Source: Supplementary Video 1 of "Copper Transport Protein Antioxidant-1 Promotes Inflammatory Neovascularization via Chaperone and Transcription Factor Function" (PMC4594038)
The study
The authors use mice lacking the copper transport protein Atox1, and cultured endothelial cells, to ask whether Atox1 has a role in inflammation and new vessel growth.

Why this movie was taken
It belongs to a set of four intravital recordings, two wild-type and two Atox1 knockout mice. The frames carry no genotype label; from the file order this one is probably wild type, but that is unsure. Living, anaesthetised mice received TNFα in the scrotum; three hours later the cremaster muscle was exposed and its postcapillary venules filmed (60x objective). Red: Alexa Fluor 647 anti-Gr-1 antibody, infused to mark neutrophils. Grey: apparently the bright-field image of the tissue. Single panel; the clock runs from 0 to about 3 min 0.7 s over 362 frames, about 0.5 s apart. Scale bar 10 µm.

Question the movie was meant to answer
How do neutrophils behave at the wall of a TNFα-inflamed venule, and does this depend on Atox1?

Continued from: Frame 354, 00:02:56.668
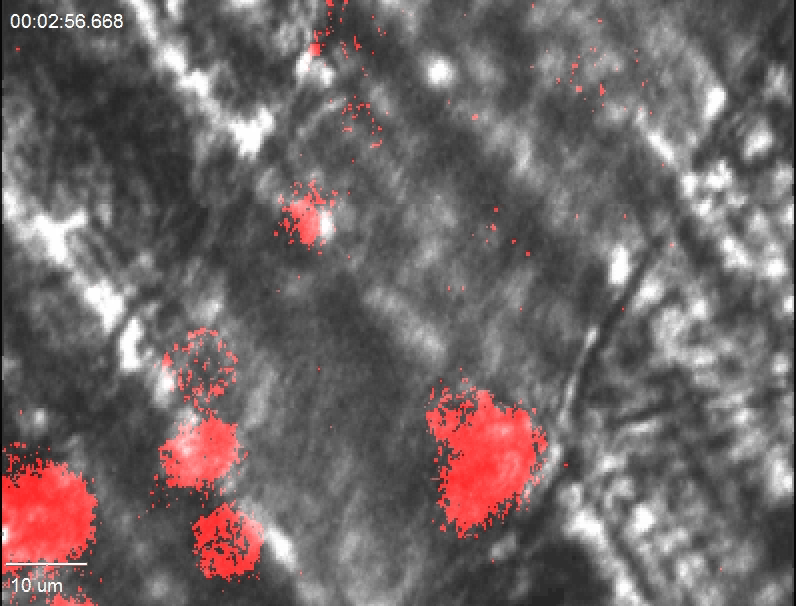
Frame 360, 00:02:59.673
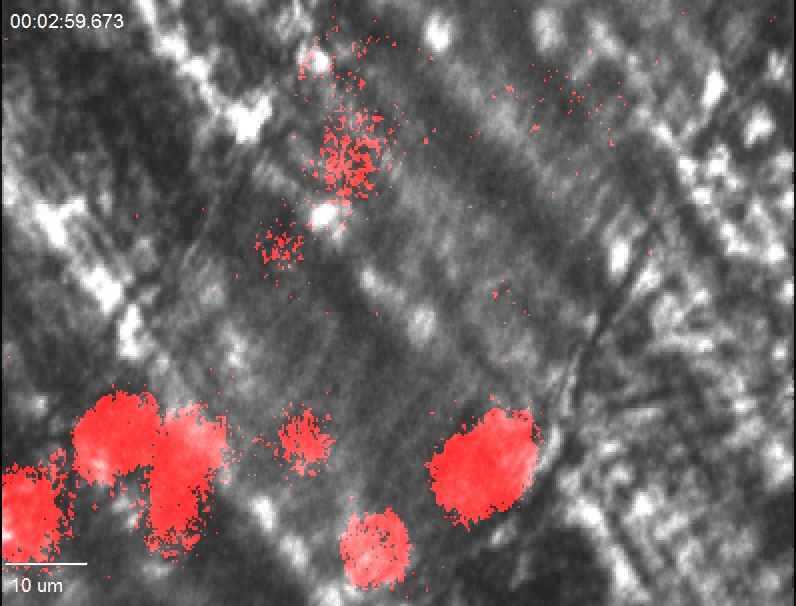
Firm adhesion and rolling still coexist at the original site as the recording nears its end. The middle neutrophil of the chain stays within about 2 µm after allowing for tissue drift, while the chain around it comes apart. Its downstream neighbour moves off slowly, then accelerates to roughly 8–10 µm/s, and its upstream neighbour rolls past at 4–5 µm/s. Two newcomers replace them: one brakes from about 4–5 to near 1 µm/s on contact, the other arrives at about 7 µm/s. Contact or local stickiness could explain the braking.

Near the far side wall, the extra lobe moves downstream and fades by 179 s, so that third cell was probably passing rather than joining. The leader and follower probably make up the remaining oblong Gr-1 label. Since about 170 s its leading edge has gained only about 4–5 µm, near 0.4 µm/s, so this looks more like strongly braked slow rolling than full β2-integrin arrest.

Between the sites another cell rolls at 5–6 µm/s. No exit is visible, and Atox1's role cannot be judged from this animal alone.

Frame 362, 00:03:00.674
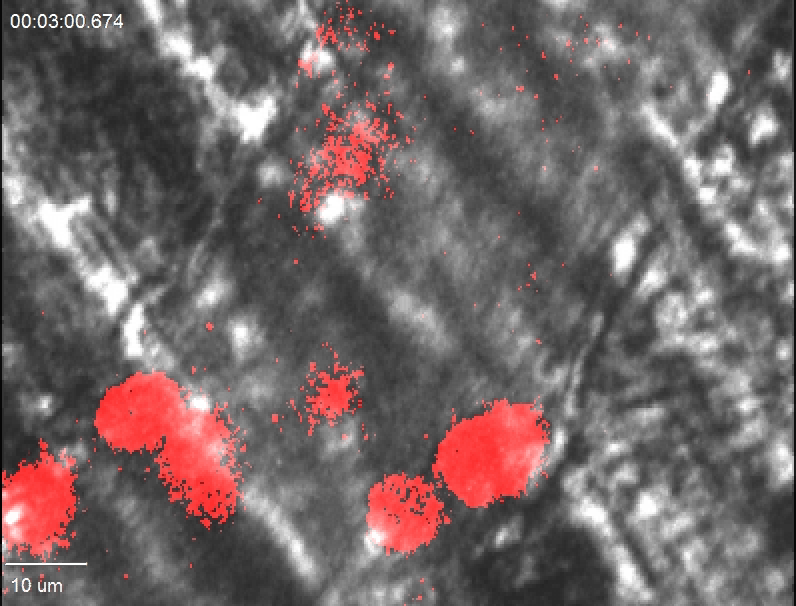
The inflamed venule ends the recording with all three behaviours still running side by side: holding, braking and steady rolling. At the original site, the held neutrophil shifts no more than about 2 µm after allowing for tissue drift, although overlap obscures its edges. The cell that had braked against it appears to swing around it, so its slowing was probably temporary. The second newcomer drops from about 7 to 3–4 µm/s as it presses alongside. This repeats the braking near an arrested cell, but drag from contact and a stickier endothelial patch still cannot be separated.

Near the far side wall, the leader and follower together advance only about 1 µm, consistent with partial β2-integrin engagement. Another neutrophil nearly reaches them at about 5 µm/s, while a fainter one between the sites rolls at about 6 µm/s.

No cell has visibly crossed the wall in three minutes. In this animal, whose genotype the frames do not show, TNFα-activated endothelium supports abundant rolling but rare arrest; whether that depends on Atox1 requires recordings whose genotype is known.

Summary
TNFα-activated venular endothelium captures neutrophils and lets them roll. From other work, P- and E-selectin carry rolling, and chemokine-activated β2 integrins binding ICAM-1 carry arrest. Throughout the three minutes, Gr-1-positive cells rolled in one direction, in bursts, alone or in touching groups, mostly at 1.5–6.5 µm/s (median about 4), with brief runs to about 12 µm/s. One site inside the vessel's outline, passed by rolling cells on both sides, held a neutrophil at nearly every look. The cell resisted displacement as neighbours touched it, slowed and left (42–69, 115–119, 136–147, 161–175 s). Its signal faded at 101–105, 130.6 and 172–175 s, so one continuous occupant is likely but unproven.

Along the far side wall, two neutrophils crept at about 0.3–0.5 µm/s from about 70 s and met by 92 s. One broke free near 102–103 s and the other left at about 122–124 s. A queue formed 20–30 µm farther downstream by 124–129 s and dispersed by about 143 s. From about 161 s cells slowed again at the first stretch of wall, and the leader moved at only about 0.4 µm/s from 170 s to the end. No neutrophil clearly converted from rolling to lasting arrest, and none visibly left the vessel.

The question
The movie answers partly: it shows how neutrophils behave, but not whether Atox1 matters. Most labelled neutrophils roll slowly, and few stay. The held site is occupied at 0, 92, 129, 161 and 180 s, well beyond the 30 s criterion if the occupant is one cell. The side-wall cells show intermediate braking. Cells remain mostly round, and longer outlines usually resolve into touching neighbours.

The genotype is not shown, and wild type should not be assumed. Of the three sister recordings, one also shows mostly round cells with few held, while the other two carry several larger or elongated neutrophils that stay for tens of seconds. Since nuclear Atox1 makes cultured endothelium hold more monocytes [PMC9496719], a rolling-rich, arrest-poor venule could equally be a knockout. A test needs labelled genotypes, scored for rolling number, speed and adhesion, with blood neutrophil counts and shear rate checked.

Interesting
1. Neutrophils brake beside a held cell, then accelerate on leaving (115–118, 136–150, 162–180 s). Either the endothelium is locally stickier, or contact between neutrophils adds drag. The pattern is fairly sure, the cause unsure. At the side wall, braking returned to the same stretch after it had emptied, which favours local stickiness there. Mapping E-selectin and ICAM-1 along the wall, and blocking L-selectin or PSGL-1, could help separate them.

2. The held neutrophil may crawl. Between 0 and 180 s its position moves steadily by about 10 µm, about 3 µm/min, partly downstream and partly across the flow, after tissue motion is removed. The short-interval comparisons missed this. Such steadiness, with the cell reappearing on the same course after each fade, favours one crawling cell over a series of replacements; confidence is moderate. Crawling after arrest usually needs Mac-1 binding ICAM-1 [PMC3603207]. Three-dimensional tracking of sparsely labelled cells, with and without Mac-1 blockade, would test it.

3. Some neutrophils seem to travel together: a pair near 94–97 s and a large unit at 129–130 s. Cohesion or shared selectin bonding could explain this, as could crowding, defocus or antibody crosslinking. Confidence is low to moderate. Genetically labelled neutrophils without antibody, compared with randomised arrivals, would test it.

